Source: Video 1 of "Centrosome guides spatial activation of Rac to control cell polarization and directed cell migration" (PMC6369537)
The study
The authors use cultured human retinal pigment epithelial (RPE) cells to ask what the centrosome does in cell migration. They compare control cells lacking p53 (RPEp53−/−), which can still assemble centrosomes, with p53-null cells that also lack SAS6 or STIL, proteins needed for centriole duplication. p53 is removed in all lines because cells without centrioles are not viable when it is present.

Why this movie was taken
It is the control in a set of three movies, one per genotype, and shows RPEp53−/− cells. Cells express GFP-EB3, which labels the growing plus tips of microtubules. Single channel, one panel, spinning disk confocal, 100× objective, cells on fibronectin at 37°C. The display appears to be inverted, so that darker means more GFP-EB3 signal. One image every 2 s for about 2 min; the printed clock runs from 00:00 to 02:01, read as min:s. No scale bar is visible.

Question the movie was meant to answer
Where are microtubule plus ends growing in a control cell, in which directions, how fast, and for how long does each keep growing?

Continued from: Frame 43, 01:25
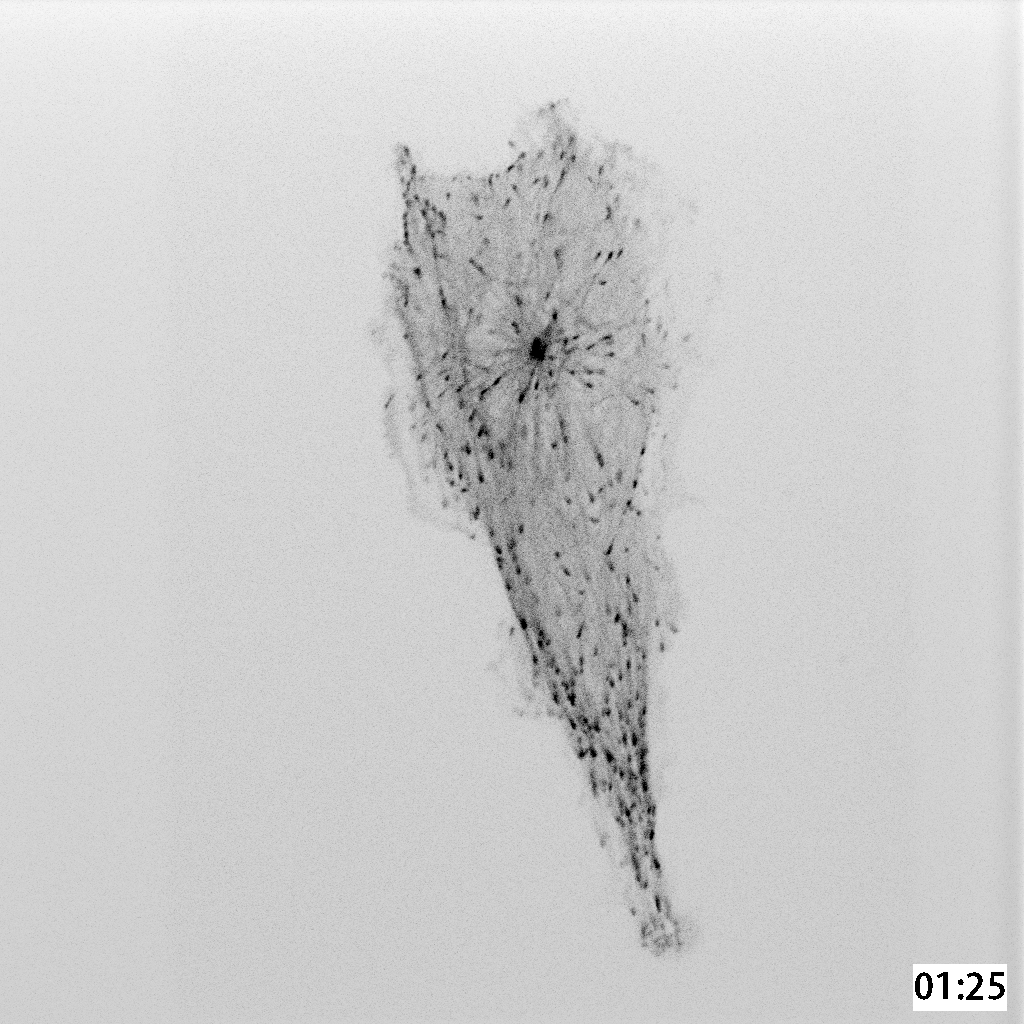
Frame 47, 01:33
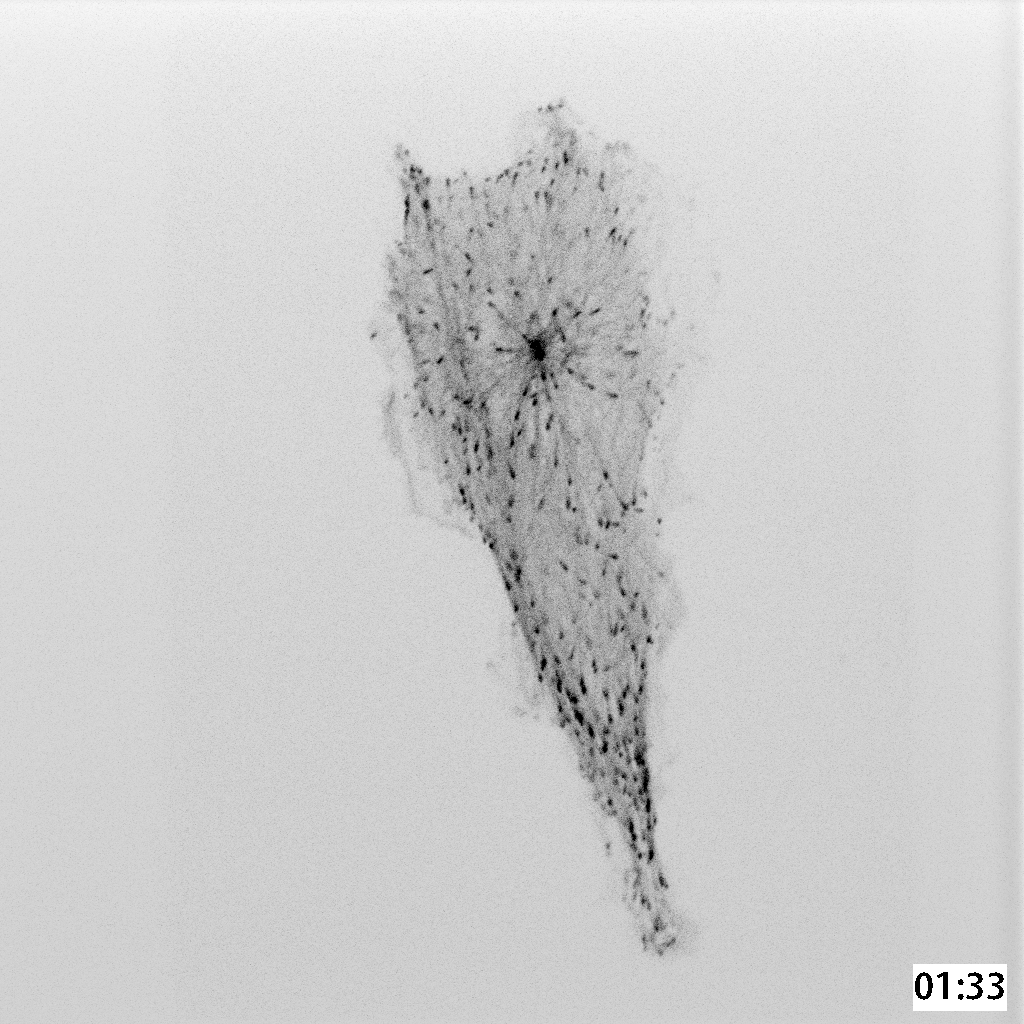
The centrosome is sending out new tips over a wide range of directions. Its focus becomes larger and irregular by 01:29. By 01:33 fresh comets spread obliquely toward the broad end and the lateral edge, while a tailward streak opens into a fan of several files. The crowded comets on the opposite flank thin as some reach the margin. Which sector is best supplied thus changes from moment to moment, as independent starts in all directions would produce without any regular alternation.

Farther out, three neighbouring plus ends on the broad side advance in small, similar steps over most of the 8 s. This shows sustained growth at closely matched rates, although tips elsewhere differ more. The earlier fan gathers into a parallel set along the taper. Opposite it, comets converge where oblique microtubules meet the margin, again suggesting capture or deflection there.

Comets reappear along the concave margin, so its depletion was turnover. A GFP-EB3 spot in the lateral fringe stays almost still from 01:29, perhaps a slowly growing plus end probing the lamella.

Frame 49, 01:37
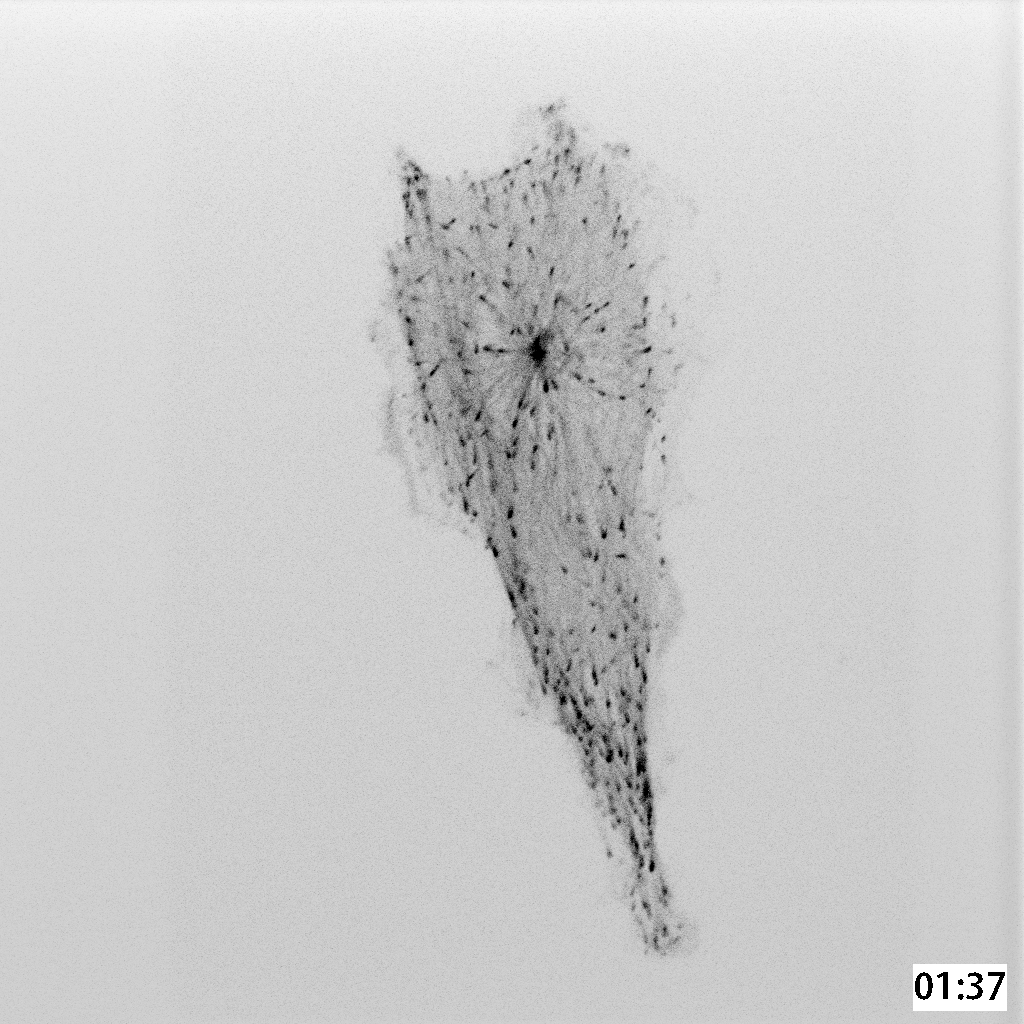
The centrosome's latest cohort is growing outward mostly along a few shared routes. A file on the flank opposite the taper lengthens along a curved path until its comets approach the margin, with some near that edge pointing tailward. This fits microtubules bending or following a bundle as they near the cortex. The lateral file also extends, and dense comets just tailward of the focus mark another start.

Tailward, the fan narrows mainly to one well-filled oblique file, and a sparse stretch opens ahead of it in mid-cell, repeating the earlier gaps between cohorts. Where comets converged near the opposite margin, some now separate and point tailward, so that convergence was at least partly microtubules crossing rather than lasting capture.

In the broad-end spike, streaks at the base give way to spots nearer the tip, probably continued growth plus some cap loss. The lateral-fringe spot fades, so that probing was temporary, though local defocus could contribute.

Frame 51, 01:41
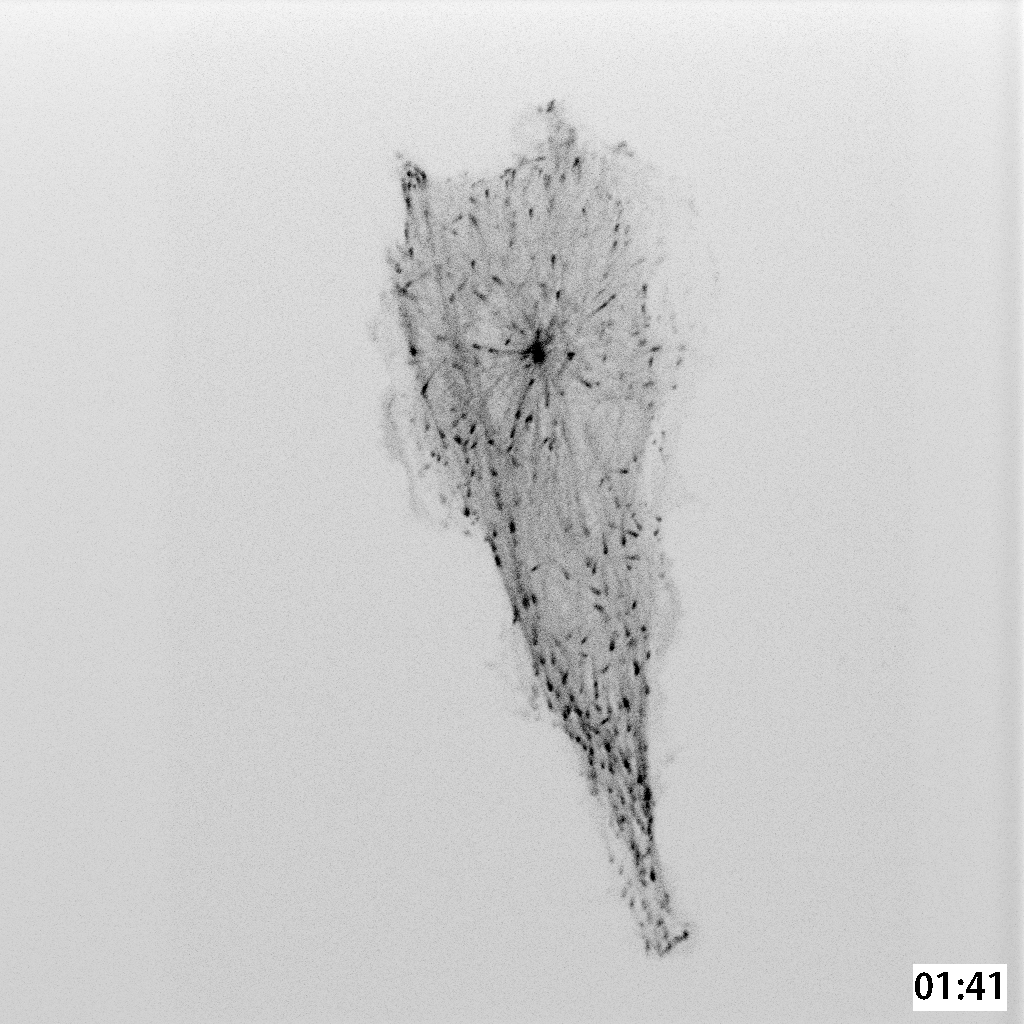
The microtubules in the curved file opposite the taper have largely finished this run of growth. Their comets shift outward by 01:39, and by 01:41 few remain along the path while comets still dot the margin beyond it. That is what a short run of starts reaching the cortex without immediate replacement would look like, though cap loss along the way may have removed some. A new comet just outside the focus on that side suggests the next start.

Tailward of the centrosome, the plus ends keep to the oblique file, and the sparse mid-cell stretch ahead persists. Others gather near the lateral edge above the taper, so arrivals there seem to outpace cap loss. On the broad side, one end steps steadily outward for the 4 s. The concave margin has begun to draw back toward the centrosome, a slow change beside the comets crossing to it.

At the tail tip, GFP-EB3 spots extend across the small lobe and a dense one forms at its outer edge, so microtubules are probably growing into it. In the broad-end spike, spots cluster near the tip, suggesting that plus ends slow or pile up there.

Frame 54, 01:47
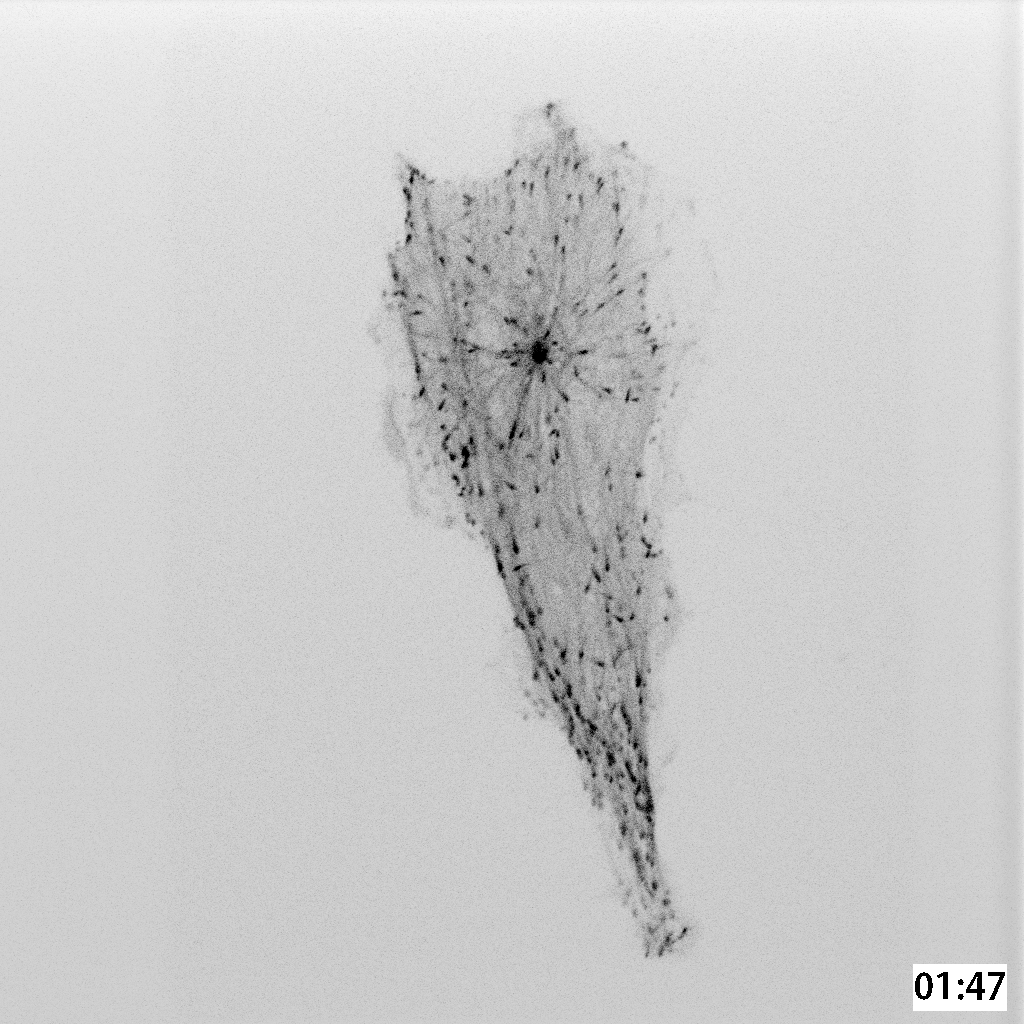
The centrosome resupplies the flank opposite the taper soon after that side's earlier file ran out. One plus end advances outward there in small steps throughout the 6 s, and by 01:47 several comets line the route toward the margin, so the gap was brief. A comet closer to the focus also moves outward, but less far, again showing unequal growth rates. The focus loosens at 01:43, then becomes compact with short comets around it, probably further starts.

Tailward, the oblique file's inner stretch loses its comets while a pair remains at its outer end, leaving a faint fibre leading back toward the focus. This fits microtubules persisting behind tips that have grown on.

At the lateral edge above the taper, comets converge into a dense clump. Many of its tips come in tailward at ordinary speed, and the clump itself moves on tailward from about 01:45, so it is more probably ends crossing or growing side by side than ends stalled at the edge. Mid-cell becomes sparser while comets line the tapering margin and tail base, so growth is channelled along the edge. In the broad-end spike and tail-tip lobe, the clusters thin, suggesting cap loss at the cortex.

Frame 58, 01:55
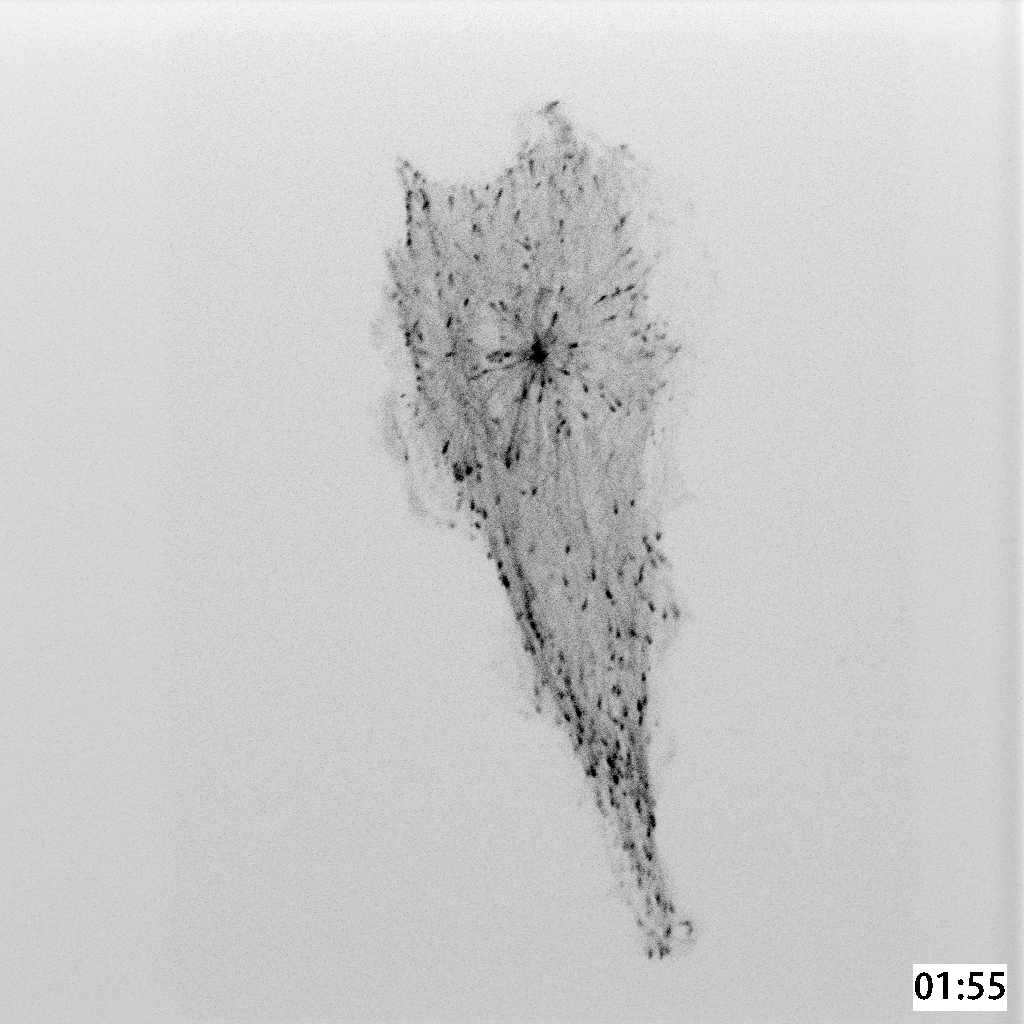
The centrosome sends out plus ends in many directions at once. Its focus lengthens tailward by 01:51, then loosens into a star as comets emerge on several sides, and by 01:55 a spaced fan reaches tailward and toward both flanks. This again suggests several unresolved growth starts, although a focus shift could contribute to the lengthening.

The dense clump at the taper advances tailward throughout the 8 s, about as far as the pair at the end of the neighbouring oblique file and as a typical mid-cell tip. These ends are therefore growing side by side, perhaps along shared tracks. Comets around the clump thin, while those farther along the tapering margin close into a nearly continuous line, consistent with growth being channelled into the tail. Two mid-cell tips also step tailward from 01:51.

Comets reappear along the concave margin, continuing the turnover there even as the margin itself draws back toward the centrosome. At the tail tip, GFP-EB3 outlines the small lobe as a curved line by 01:53, perhaps a microtubule bending along its edge, though membrane-associated signal could look similar.

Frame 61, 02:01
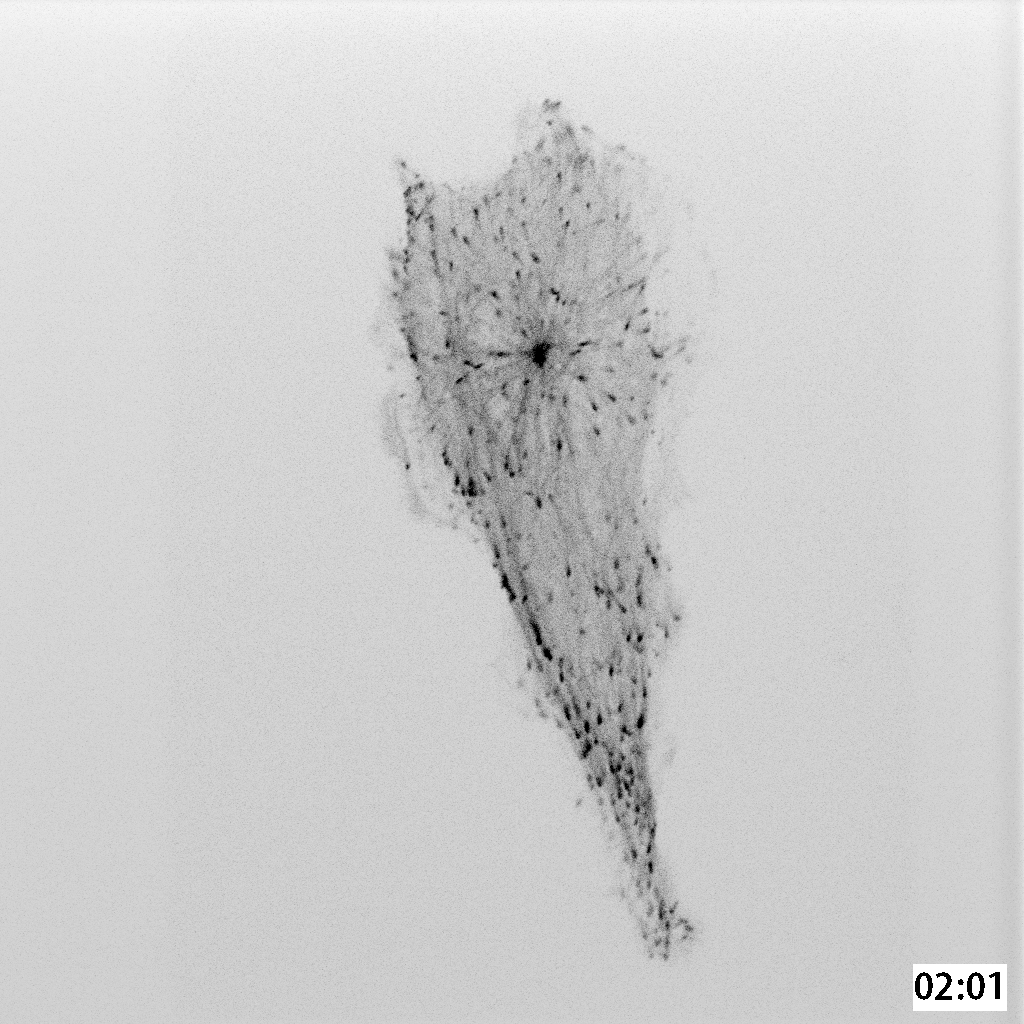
The microtubule array ends the movie as it began: growing outward from the centrosome and renewing as older tips lose their caps. The star of comets opens into a wider ring by 02:01, with comets stepping toward both flanks and the tail. The focus is compact again, and the tailward zone beside it thins.

Mid-cell tips and the clump at the taper advance tailward through all 6 s by similar distances, while the neighbouring oblique pair lags slightly. Along the tapering margin, a dense streak also moves tailward at ordinary speed, probably several ends sharing a bundle. Comets thin at the concave margin, and the tail lobe's curved line breaks into spots, which fits separate growing ends better than one bent microtubule. The side protrusion has faded almost completely, so it has retracted or left focus.

In this control, plus ends thus grow mainly centrosome-to-periphery, at about 0.3% of the cell's length per second. Many persist for tens of seconds, the longest about a minute, and tips slow to roughly half speed at the tail tip and concave margin. Absolute speed needs a scale. Over the two minutes the concave margin has drawn back by about 2% of the cell's length while spike and tail tips stayed put, which is local retraction rather than migration.

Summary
The centrosome of this RPE cell organises a radial microtubule array whose plus ends grow outward. GFP-EB3 binds the growing tip and is lost when growth stops, so comets show current polymerisation. Already at 00:00, comets surround one dense focus and occupy the whole cell. New tips leave the focus throughout, sometimes as visible fans, files or an arc (00:26, 00:38, 01:02, 01:55). The number leaving varies no more from moment to moment than random, independent starts would, so these groups are not evidence of synchronised rounds. They disperse because tips grow at unequal rates and lose their caps (01:19).

Near the lateral margins, some comets come to point tailward, probably deflected by the cortex or guided by bundles. The tapering body channels them into parallel rows in the tail. Comets at the cortex turn over: the tail tip loses about half its comets by 00:32 and regains them by 00:38, and the concave margin also loses and regains comets. The array keeps its form while its tips change, even as the side protrusion fades and a faint fringe brightens beside the broad-end spike.

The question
The movie answers most of this. Location is clear: plus ends grow throughout the cell (00:00, 00:26, 02:01). So is direction: about 85% of tracked tips move outward from the centrosome and about 6% inward, and in the tail over 90% run tailward; some mid-cell tips grow obliquely (01:02, 01:19).

Speed has no absolute value without a scale bar, but a typical tip covers 0.3% of the cell's length per second (middle half 0.24–0.34%), slowing to roughly half of mid-cell speed at the tail tip and concave margin. Growth often lasts tens of seconds: among tips clear of their neighbours and followed for at least 8 s, a quarter lasted 16 s or more, and the longest single tips were followed for about 45–65 s. These are lower bounds, because crowding and focus cut tracks short.

If magnification is equal, tips in the companion movies run at about 95% (SAS6-deficient cell) and 75% (STIL-deficient cell) of this pace. One cell per genotype cannot show a real difference.

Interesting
1. Fans and an arc of comets look like bursts, yet counts of tips leaving the centrosome match random starts. Strong synchronised bursts would have shown; mild modulation, or reuse of single tracks, would not. Fairly sure there is no strong pulsing. Test: faster imaging with lattice and γ-tubulin labelled.

2. The tail base stays crowded while mid-cell is sparse (00:56, 01:47). Funnelling could explain this, but so could rescue or non-centrosomal initiation: about a third of sustained mid-cell tracks begin with no comet close by in the preceding image. Sure of the crowding, unsure of its origin, since faint tips or focus could mimic new starts. Test: map track origins with labelled lattice, or ablate the centrosome and see whether tail growth continues.

3. The concave margin draws back toward the centrosome by about 2% of the cell's length, fastest after about 01:35, while the spike and tail tips stay put and the centrosome moves under 1% tailward. This weakens my guess that the broad end leads, although a thin sheet may be spreading beside the spike. Confident of the movement, unsure of its cause. Test: longer imaging with membrane and adhesion markers.

